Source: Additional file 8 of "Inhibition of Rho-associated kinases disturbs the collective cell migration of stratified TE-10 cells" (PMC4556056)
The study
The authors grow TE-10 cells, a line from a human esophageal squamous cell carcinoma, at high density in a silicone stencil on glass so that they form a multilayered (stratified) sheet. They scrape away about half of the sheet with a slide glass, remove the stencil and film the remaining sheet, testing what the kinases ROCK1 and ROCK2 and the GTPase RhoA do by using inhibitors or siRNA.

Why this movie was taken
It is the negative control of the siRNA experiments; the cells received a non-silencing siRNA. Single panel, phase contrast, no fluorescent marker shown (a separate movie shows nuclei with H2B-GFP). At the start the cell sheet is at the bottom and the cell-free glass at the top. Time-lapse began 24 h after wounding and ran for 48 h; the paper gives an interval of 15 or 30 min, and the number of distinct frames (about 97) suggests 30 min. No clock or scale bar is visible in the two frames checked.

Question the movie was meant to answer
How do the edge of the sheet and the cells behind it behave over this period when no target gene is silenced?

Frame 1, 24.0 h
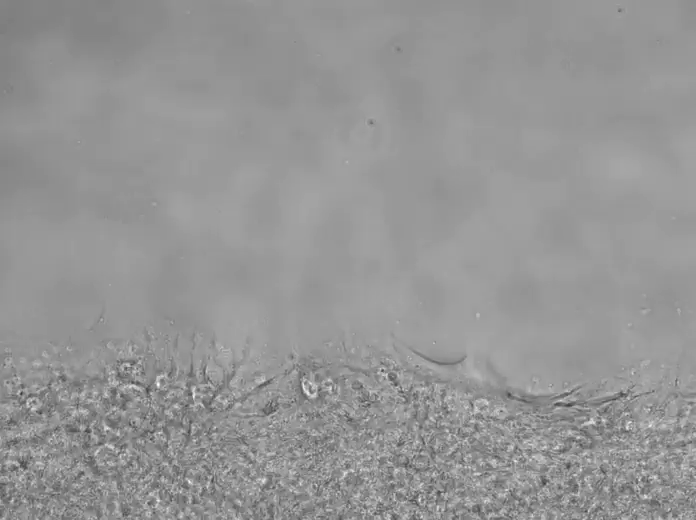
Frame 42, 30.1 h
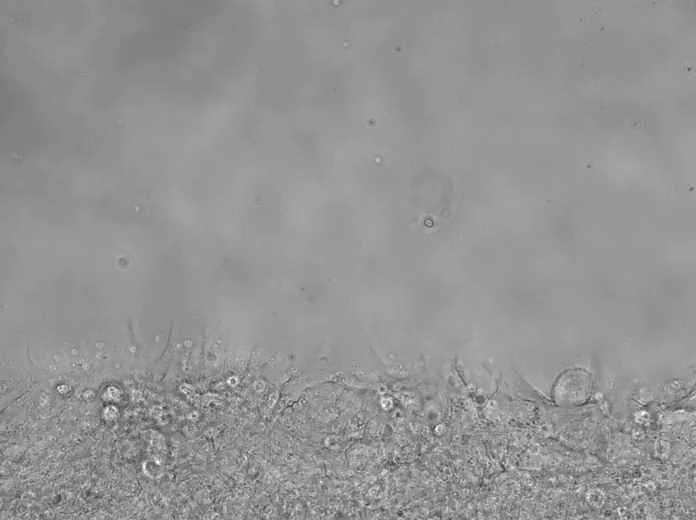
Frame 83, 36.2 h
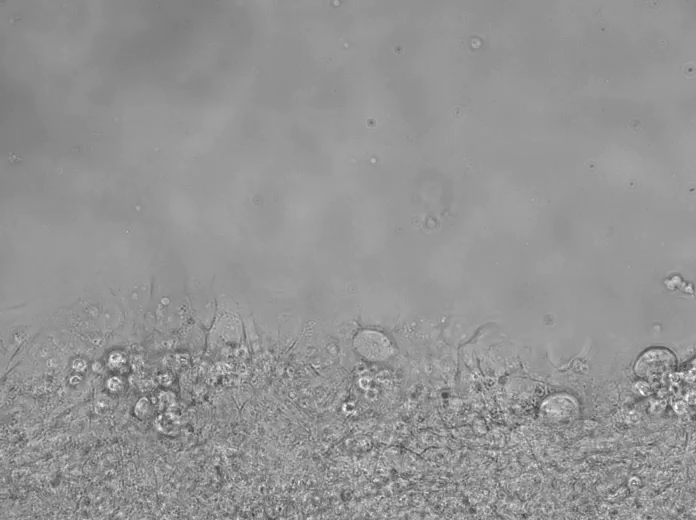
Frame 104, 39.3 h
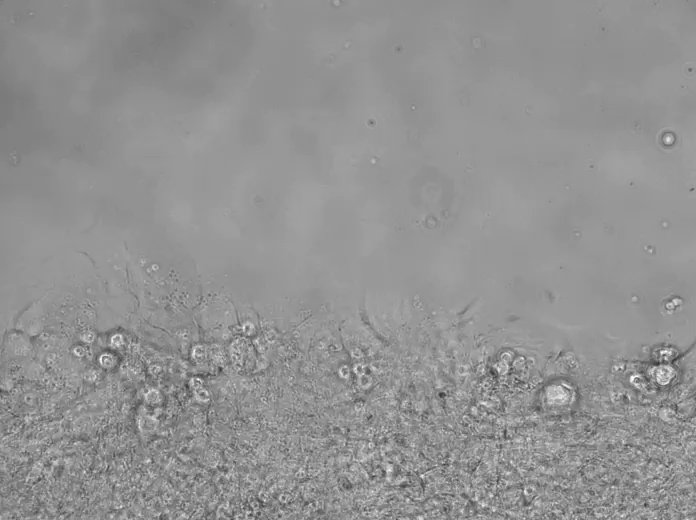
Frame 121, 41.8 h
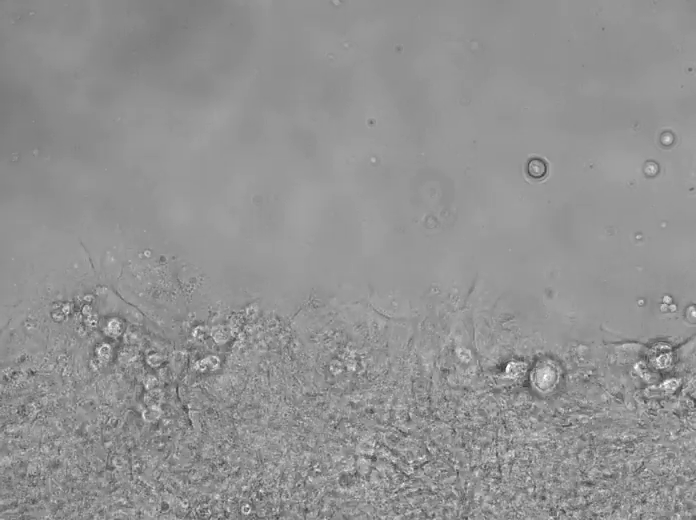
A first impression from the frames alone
Giant front cells attempt three- and four-way division, and one seems to fuse back into a single cell. Frames: a very large sphere stands at the edge at 30.1–30.8 h and is gone by 32.2 h. Another rounds up at the leading flank, is round at 33.5 h and is a larger pale patch by 34.8 h. By the notes, which used the companion H2B-GFP recording, both carried Y-shaped chromatin plates and gave three and four bodies, and the four were soon enclosed by one rim. Established: polyploid cancer cells often divide in a multipolar way and often fail cytokinesis. Inference: failed multipolar division would keep giant cells at the front, where large spread cells could pull strongly without adding daughters.

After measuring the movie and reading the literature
Giant edge cells divide into three, not four
Two giant cancer cells at the edge of a moving sheet each divided into three rather than two; the reported four-way division was three daughters plus an ordinary dividing neighbour, and whether the daughters rejoined cannot be told from this movie.

What cannot be shown comes first. The claim that the daughters fuse back needs a membrane label, which this experiment lacks. Two substitute tests failed to support it. Cell A's daughter nuclei stay 9-34 pixels apart for over five hours, but other front nuclei are just as close, with a median nearest neighbour at 19.7 pixels and a second at 32.4. And most ordinary two-way divisions viewed in the same film also lose any readable border once the sisters flatten.

What is seen is a three-way division in 2 of 2 giant cells. At the slower margin a large sphere shows a Y-shaped chromatin plate, then three round bodies at 31.3 h, then a flat concave sheet. On the leading flank a flat area holding three touching nuclei rounds up, forms a Y plate, and at 34.3-34.6 h four bright bodies lie together.

The fourth body is not a daughter. It has its own straight metaphase plate and then an ordinary two-way anaphase, and its chromatin was condensing outside the giant before the giant split. The other three masses hold 76-90% of the plate's H2B signal, depending on the background used. Four-way division therefore stands at 0 of 1.

Rejoining remains possible. At the next image, a smooth outer rim covers the daughters of cell A and a continuous concave edge covers those of cell B. I give 0.45 to at least two daughters reuniting in at least one cell. Three complete daughters side by side are about as likely.

Three-armed plates also occur in both vehicle-control nuclear movies opened, so siRNA transfection is not required. Of three followed, one split in three, one became a bar and split in two, and one was unclear. I claim no rate, no preference for the edge, no cause and no role in migration; the pulling hypothesis is untested.

The paper reports mitosis at the leading edge and counts divisions without separating types in the text found or Fig. 6. The control panel of Fig. 5 and additional files 2, 3, 18 and 24 do not show these events. Multinucleated cells entering multipolar mitosis and fusing back are published (PMC4891019), as are tripolar daughters that stay apart or fuse (PMC3071733) and spontaneous tripolar mitosis (PMC13325660). Only the setting is left as new. The practical lesson is that a dividing neighbour can pass for an extra daughter.

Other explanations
1) Four-way division of cell A: rejected (0.02). The fourth body has its own straight plate and bipolar anaphase.
2) Three complete daughters flattening side by side, borders unreadable: 0.5. For: all three bodies well rounded in both cells; bipolar sisters also lose visible borders; nuclear spacing ordinary. Against: smooth common outer outline, which abutting cells could also give.
3) Two daughters reunite, third separate: part of the 0.45. For: left and middle nuclei overlap at f83-94 while the top stays distinct; overlap in projection is not proof.
4) The rim belongs to an overlying neighbour: 0.1; it lies where the bodies were one image earlier.
5) Dying or floating spheres: rejected; mitotic chromatin, then spreading.
6) Giant cells kept at the front to pull the sheet: untested; no force, lineage or edge-preference measurement.

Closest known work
Nearest: PMC4891019 (opened). Chrysotile-treated RPE-1 and LC-HK2 cells: multinucleated cells enter multipolar mitosis, divide into two to four, and often fuse back. Same proposed sequence; differs in trigger, cell line and no migrating edge.
PMC3071733 (opened): tripolar divisions whose three daughters stay apart or fuse during cytokinesis; four daughters merging to two. Chrysotile-induced.
PMC13325660 (opened): spontaneous tripolar mitosis in MCF10A, about 1-2%, polyploid progeny through cytokinesis failure.
PMC6721694 (opened): polyploid cells from cytokinesis failure or fusion divide mostly multipolar, also in unheated controls.
PMC9957731 (opened): multipolar endomitosis in polyploid giant cancer cells.
PMC9581214 (abstract only): review of giant cancer cells and invasion.
Left as new: only the setting (TE-10, moving sheet edge), 2 cells; none of the titles and abstracts returned had it.

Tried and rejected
Four-way division: rejected. Close nuclei as evidence of one cell: withdrawn after the spacing comparison. Missing phase borders as evidence of one cell: withdrawn after viewing bipolar divisions, most of which also lack readable borders. Automatic mitosis detection gave many debris and noise candidates (1,048 in file 7), so no rate is claimed. Sphere segmentation failed for the small neighbour and for cell A at f60 and cell B at f43; only f47, f64 and f67 fits are quoted, and the neighbour's width of about 25 px is by eye. Nuclear tracking lost identity after about 42 h. File 7: a Y plate at f179 gave three bodies, then spread or C-shaped nuclei, borders unreadable; a three-armed figure at f268-275 became a bar and split in two. File 5: a Y at f196 had an unclear fate, and another cell stayed condensed for many images.

